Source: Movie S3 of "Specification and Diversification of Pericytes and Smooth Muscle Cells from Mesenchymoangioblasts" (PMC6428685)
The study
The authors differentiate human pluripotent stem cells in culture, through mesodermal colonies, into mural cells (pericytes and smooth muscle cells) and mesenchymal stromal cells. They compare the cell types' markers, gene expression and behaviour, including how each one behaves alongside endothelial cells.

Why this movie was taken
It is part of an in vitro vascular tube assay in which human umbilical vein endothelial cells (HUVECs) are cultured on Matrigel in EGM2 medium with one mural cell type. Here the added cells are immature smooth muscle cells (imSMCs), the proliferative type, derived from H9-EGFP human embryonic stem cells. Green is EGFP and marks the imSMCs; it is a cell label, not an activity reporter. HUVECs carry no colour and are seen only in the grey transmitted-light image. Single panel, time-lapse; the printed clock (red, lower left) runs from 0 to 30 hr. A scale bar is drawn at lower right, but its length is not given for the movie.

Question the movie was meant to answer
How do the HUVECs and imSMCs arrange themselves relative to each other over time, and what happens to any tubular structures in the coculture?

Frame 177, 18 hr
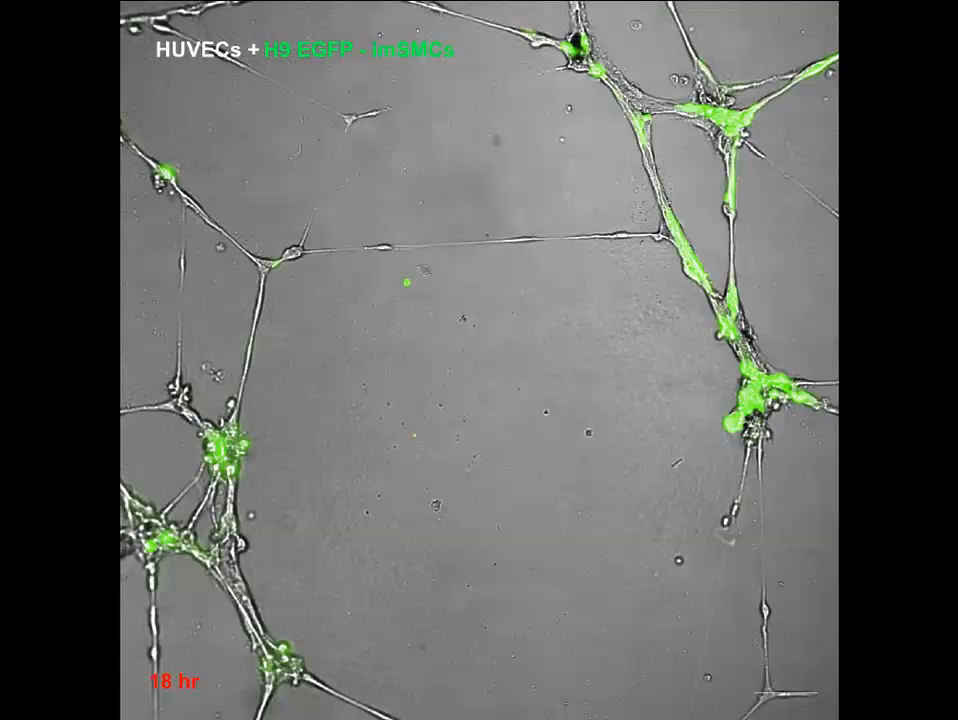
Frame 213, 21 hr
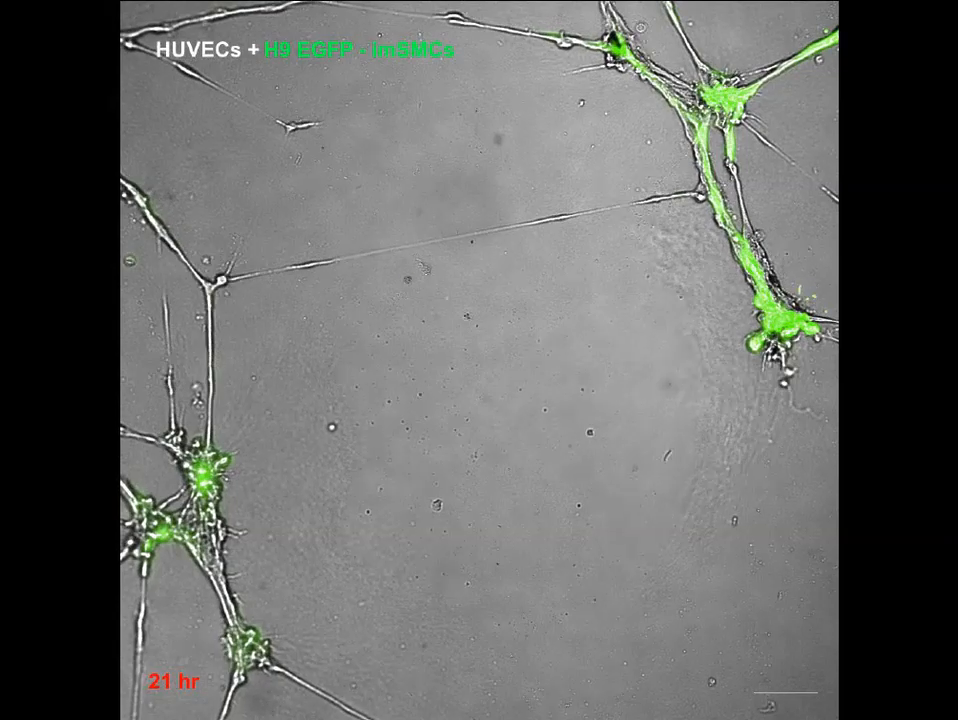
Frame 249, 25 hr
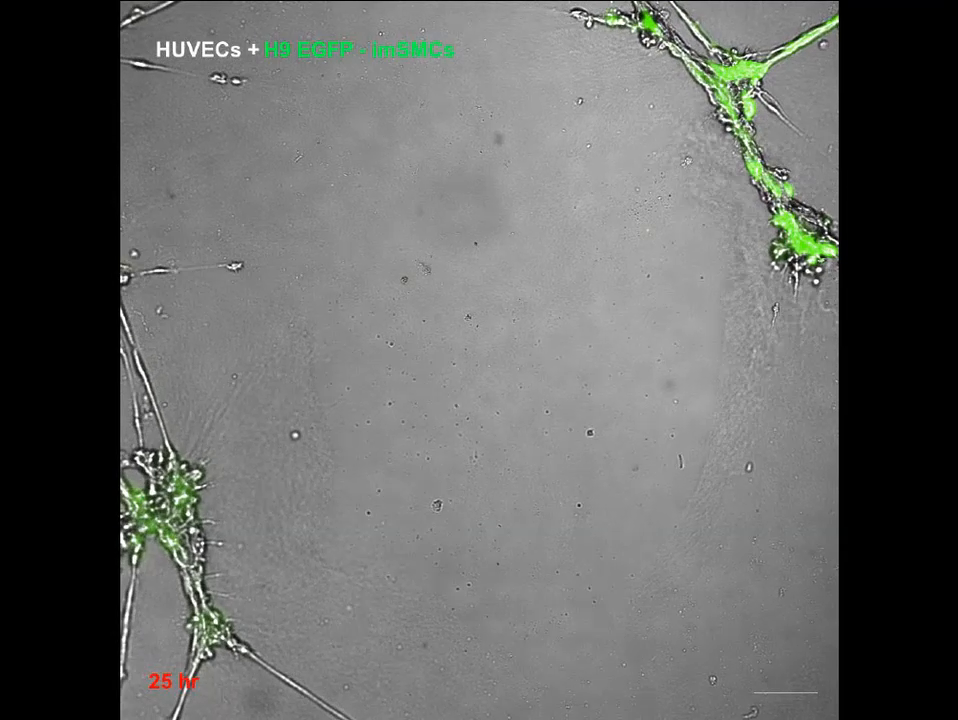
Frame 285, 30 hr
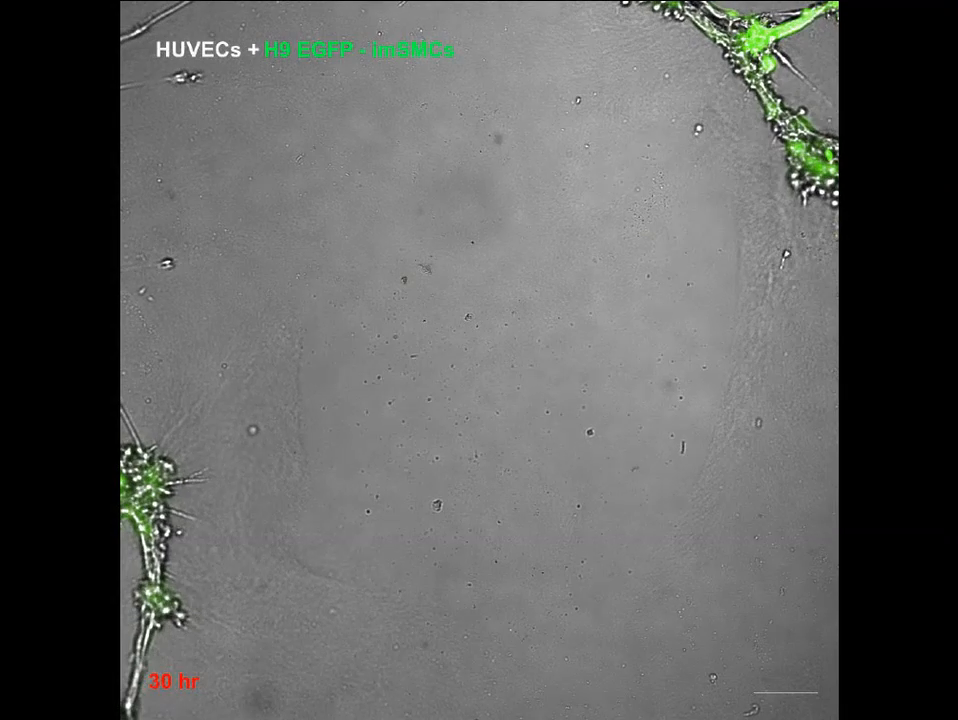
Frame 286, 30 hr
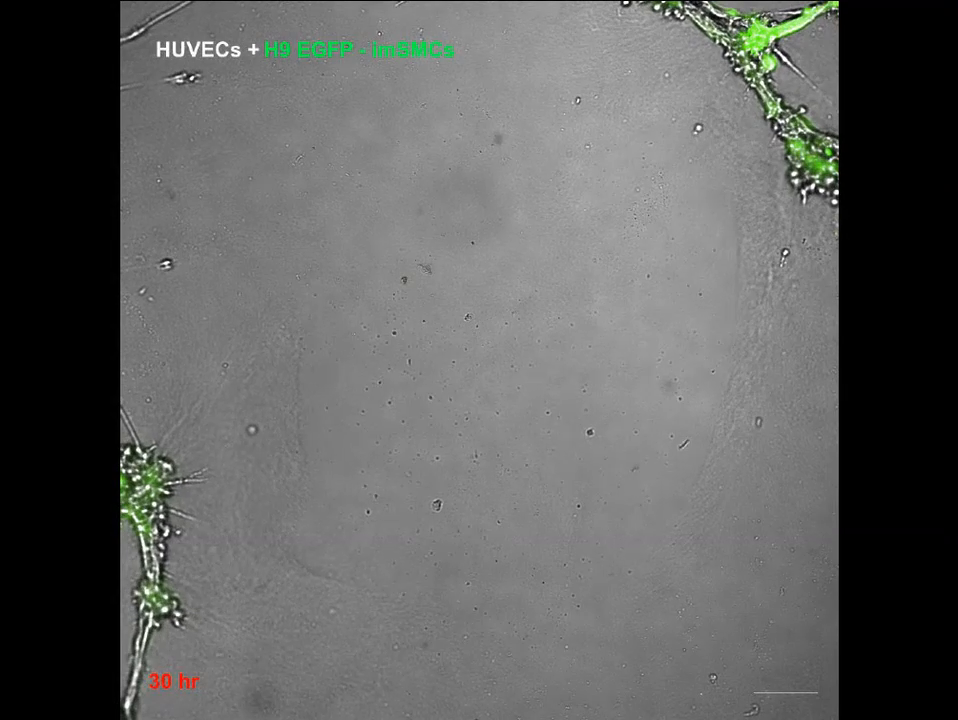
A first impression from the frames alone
Apparent inside-out arrangement: EGFP core with rounded unlabelled cells outside. Seen: late in the movie the lower-right node has a compact EGFP-positive core fringed by rounded, unlabelled cells, and similar beads line the wall above. In a vessel, mural cells lie outside the endothelium, so if the outer cells are HUVECs the layering is reversed. Established knowledge: endothelial and smooth muscle cells mixed in spheroids can sort with endothelial cells at the surface. Inference: the contracting cord may switch from vessel-like to spheroid-like sorting. Alternatives are dying imSMCs that have lost EGFP, or dead HUVECs being shed; one round imSMC on this node does lose its EGFP by about 24 hr.

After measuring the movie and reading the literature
A ragged rim around a shrinking muscle-cell clump
Late in the movie one green muscle-cell clump carries a rim of small, mostly colourless beads, but the movie cannot show that these are living vessel-lining cells on the outside, and the one muscle cell that could be followed at the rim lost its green and broke into similar beads.

When immature smooth muscle cells (imSMCs) are mixed with HUVECs on Matrigel, they line up along the endothelial cords, then the network is pulled into islands. Does the right-hand island end inside out, with endothelium around a muscle core?

Three tests this needs cannot be run: a HUVEC label, a depth stack and a death stain. What follows separates what is seen from what is inferred.

Seen: in one island, frames 220 to 286, an EGFP core carries a rim of bright beads. Most detected spots lie outside the green mask (60/66, 55/57, 48/51), but about half of those carry weak green. The rim is older than reported: it is already there at frame 177, directly after a discontinuity in the recording, so its start was missed.

Several measurements speak against a special outer layer. The outside fraction is as high on the left island, which looks intermixed (0.95 to 1.00). Spot number on the right does not climb (51, 73, 70, 58, 50 at frames 177, 200, 220, 265, 286); density rises because the tissue shrinks. The rim is lopsided, heaviest at the free tip.

Two events show where beads can come from. Mostly unlabelled strands hanging from the tip at frames 177 to 192 shorten and leave beads and retraction fibres; that they are HUVECs is inferred. And the one rim imSMC that could be followed fell from 0.66 to 0.09 of core brightness between frames 200 and 247, with imperfect hand-set positions, and broke into beads while the core held steady. This is one cell, so it shows that an imSMC can become such beads, not how many do. Green also spreads outside the core late on, but the core blurs by then, so defocus may explain it. The one comparison movie, with pericyte-type cells, has no such rim around its nodes, which is weak evidence given its different contrast.

The best reading, at about 60%, is a ragged edge of retracted strands and fragmenting cells of both kinds around packed imSMCs. Sorting of live HUVECs to the outside remains possible but nothing here favours it.

The paper reports that SMCs pull tubes apart, shows imSMC contraction in Figure 5, and shows the clump with dark bodies round it in Figure 4E without comment in the passages read. PMC6315484 describes endothelial cells at the edge of MSC spheroids. What remains new is small: one rim and one fading cell.

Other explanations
1. Live HUVECs sorted to the outside of an imSMC core, about 12%. For: the appearance in 1 of 2 islands, and endothelial cells at low proportion gather at the periphery of MSC:EC spheroids (PMC6315484). Against: lopsided beaded rim, intermixed left island, no cells seen moving from core to surface. The 'outside' fraction is no evidence either way, as it is equally high on the left.
2. Beads mainly HUVEC, retracted or dying, with little from imSMCs, about 13%. For: mostly unlabelled strands retract at that spot; roughly half of outside spots have green excess below 10 at frames 245-286 (34/60, 23/55, 20/48). Against: 1 of 1 followed rim imSMC became beads.
3. Beads mainly imSMCs that lost EGFP, about 8%. For: the one cell, and fading green on the left island (area >50 falls from 1,726 to 256 px). Against: strand retraction; the fading may be defocus or tissue leaving the frame.
4. Display, focus or overlay effect, about 7% as main cause. Green overlay flattens transmitted detail over the core, so unlabelled cells over or in the core would be missed; the late core blurs. It cannot make the dark-ringed beads. Bleaching alone does not fit the one cell, whose neighbour kept its EGFP to frame 247.

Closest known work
Nearest: PMC6428685 itself (opened, passages and figures): same assay and outcome, with the rim visible in Figure 4E. What is left as new is only the time course of one rim and the fading of one cell.
PMC6315484 (opened, passages): ECs in lower proportion accumulate at the periphery of MSC:EC spheroids, and Notch inhibition favours peripheral layering. Same: endothelial cells outside a mesenchymal mass. Differs: suspended, labelled spheroids, MSCs not SMCs, no collapsing Matrigel network.
PMC7049785 (opened, passages): EC-SMC spheroids of intermediate packing with live/dead staining, dead cells mainly inside; no layering statement in the passages read.
PMC11219904 (opened, passages): coronary SMCs recruit poorly to EC tubes compared with pericytes; no rims.
Classical EC-SMC spheroid work with an endothelial surface is recalled but was not found in the searches, so it is a lead only.

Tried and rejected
Bead size as whole cell or fragment: uninformative, 2.6-2.7 px late against 2.75 px for mixed frame 1 objects, and the filter favours that size. First spot density with a broad tissue mask suggested a late rise and a contrast with Movie S1; a tighter mask showed that the spot number does not rise and the density gain follows tissue shrinkage. That script failed on Movie S1 after frame 176 because too few spots were found, so the tighter comparison is missing there. Fraction of spots outside green as a test of layering: rejected, equally high on the intermixed left island. First positions for the fading cell were misplaced, then hand-set, still imperfect. Residual green as a sign of imSMC origin: weakened by late blur of the core. Following further rim cells: the late montage gave no second isolated rounded cell at the node with a clean outcome. Ten literature searches did not find the same rim in a Matrigel network.

